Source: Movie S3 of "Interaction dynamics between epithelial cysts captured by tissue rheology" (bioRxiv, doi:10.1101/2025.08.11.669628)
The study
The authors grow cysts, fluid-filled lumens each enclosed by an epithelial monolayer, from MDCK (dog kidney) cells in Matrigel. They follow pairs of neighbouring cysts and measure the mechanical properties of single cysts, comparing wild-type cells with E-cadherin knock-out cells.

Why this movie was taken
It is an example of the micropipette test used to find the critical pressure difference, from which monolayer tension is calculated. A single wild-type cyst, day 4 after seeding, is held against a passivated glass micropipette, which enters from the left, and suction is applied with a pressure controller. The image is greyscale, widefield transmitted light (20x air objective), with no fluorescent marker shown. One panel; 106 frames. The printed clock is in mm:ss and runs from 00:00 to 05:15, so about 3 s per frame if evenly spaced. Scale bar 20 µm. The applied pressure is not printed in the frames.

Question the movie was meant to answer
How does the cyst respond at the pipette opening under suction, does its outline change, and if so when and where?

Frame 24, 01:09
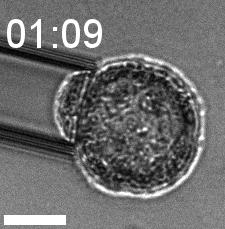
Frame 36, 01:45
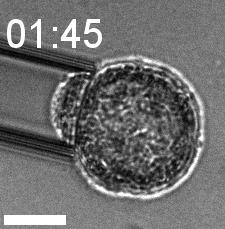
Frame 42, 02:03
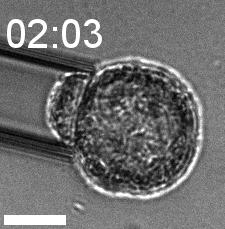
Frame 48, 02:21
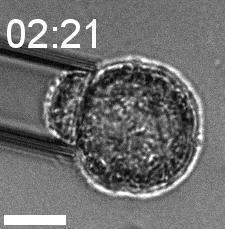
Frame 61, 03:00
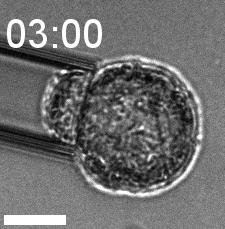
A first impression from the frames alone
Cap curvature is nearly saturated before the second step, yet the wall takes that step without being drawn in. Frames: the cap is about 9 µm deep at 01:09, a little over 10 µm at 01:45, steps to 11-12 µm at 02:03, then creeps to 14 µm. Inference from geometry: for a spherical cap on a bore of about 11 µm radius and a body of about 22.5 µm radius, the term (1/Rcap - 1/Rcyst) is already about 90% of its maximum at 8 µm depth, 96-97% at 9 µm and above 99% at 10 µm. A wall with fixed tension would then have almost no capacity left, and any appreciable suction increment at 02:03 should cause unlimited entry. The patch instead jumps only about 1.5 µm and slows. Either its tension rises with stretch, something other than Laplace tension (bending, bulk elasticity, friction) carries load, or the 02:03 event was a very small increment or delayed yielding. The hemisphere criterion would then give a stretch-dependent tension, not a resting tension.

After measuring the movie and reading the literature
Aspirated cyst wall steps in, then creeps
In one cyst under suction, a patch of wall moves in by two quick steps and then creeps; its outline was flatter than the finding assumed, and with no pressure record the movie cannot show that tension rises with stretch, which the authors' own model already says.

The test that would settle this, tension against strain at each suction step, cannot be run: the movie carries no pressure, and no pressure trace was found in the figures or supplement pages opened. What follows concerns one cyst, two inward steps and one release.

A patch of cyst wall jumps into the pipette at 01:00, creeps to 10.5 µm by 02:00, jumps 1.66 µm in one frame at 02:03, creeps to 13.7 µm, and recoils partly on release. The second jump is over ten times the frame scatter. The first reader's steps are real.

The reader argued that the cap was already so curved before 02:03 that a wall of fixed tension had nothing left to give. That curvature was derived from depth, assuming a spherical cap pinned at the mouth. Traced directly, the rim is flatter: 0.68-0.74 of the limiting term just before 02:03, against 0.99 from depth, and below 0.9 in all settings in 16 of 16 frames before the step. Synthetic pinned caps are read correctly, to about 0.07. A cap on a short collar reproduces the outline; a pinned cap does not.

Three results count against making more of this. Fitted curvature does not rise across the step, and the front flattens afterwards, so spare curvature probably did not absorb the step. The one real calibration, a 15 µm deep tongue in Movie S4, also looks flat, so the optics near the glass may flatten outlines. And a second measure, height above the contact line, failed its control and is withdrawn.

Unlimited entry is in any case not expected in minutes. The paper's viscosity with an assumed 7 µm wall gives about 0.13 µm per minute per 100 Pa of excess suction (inference), near the late creep of 0.34 µm per minute for a few hundred pascals, though slower than the early creep. S4 also decelerates, but it is very probably the same cyst, so it is not independent.

The simplest reading is a critical-pressure search on a viscoelastic wall, with the 02:03 step reaching one pipette radius, the paper's criterion. If suction rose there, rising tension or another load-bearing element is likelier than spare curvature, but cause is untested.

The reader's conclusion is already the authors': tension is a constant plus a modulus times areal stretch, and the threshold value is that of a wall stretched to twice its area, tabulated at 16 mN/m against a 0.42 mN/m baseline. Strain-dependent tension is also published for suspended monolayers. What remains is a possible geometric bias from the flat front, unproven in one cyst.

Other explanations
(1) Constant tension with spare curvature, plus viscosity. FOR: fitted curvature is below the limit before 02:03 in 16 of 16 frames. AGAINST: fitted curvature does not rise across the step; the 1.66 µm jump within 3 s is not viscous. 12% as the full account.
(2) Very small pressure increment at 02:03, or delayed yielding. FOR: pressure unknown. AGAINST yielding: as abrupt as 01:00. Small increment 30% (compatible with the best explanation); delayed yield 5%.
(3) Bending, cell thickness or wall friction carry load. FOR: front flattens as it deepens; irregular rim; 7 µm remains after release. AGAINST: passivated pipette; refraction or the bright halo may flatten the outline. Contribution 45%, sole cause 10%.
(4) Drift, focus or splice artefact making the step. Rejected: over ten times frame scatter after drift correction. 2%.
(5) First reader's saturation arises from converting depth into radius with a pinned spherical cap. Synthetic cap-plus-collar reproduces the measured tip, radius and drop; a pinned cap does not. 65%, because S4 leaves optical flattening possible.

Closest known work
Nearest: the source preprint 10.1101/2025.08.11.669628 (opened): same conclusion, stretch-dependent tension at the l = Rp criterion; it lacks a curvature measurement. Left as new: only that the aspirated outline looks flatter than the assumed cap, in 1 cyst.
PMC11525174 (passages opened): suspended monolayers, tension rises with strain and stiffens above 50%; uniaxial, no pipette.
PMC10045894 (passages opened): spheroid aspiration with tongue creep and a critical pressure obtained from retraction; solid spheroids, no lumen.
PMC12238380 (passages opened): MDCK cysts and pipette surface tension; no strain analysis in the passages seen.
Guevorkian 2010 and 2011 appear in the references of PMC10045894; not opened.

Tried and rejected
Cannot be run: tension per step (no pressure); knock-out, blebbistatin or other bore sizes (no movies). Withdrawn after its control failed: height above the contact line. Withdrawn: the claim that curvature rises towards its limit across the second step; the fit is flat there and the apex flattens. S4 frame 9 is no longer used as proof that the method returns the bore radius. Threshold-edge fits too noisy. S4 registered to the S3 wall locked on a wrong fringe; re-measured on its own axis. Moves at frames 33 and 53 are whole-body drift. An exponential on plateau 1 is no better than a line (rss 0.57 v 0.58); on plateau 2 it is better (1.49 v 2.46).

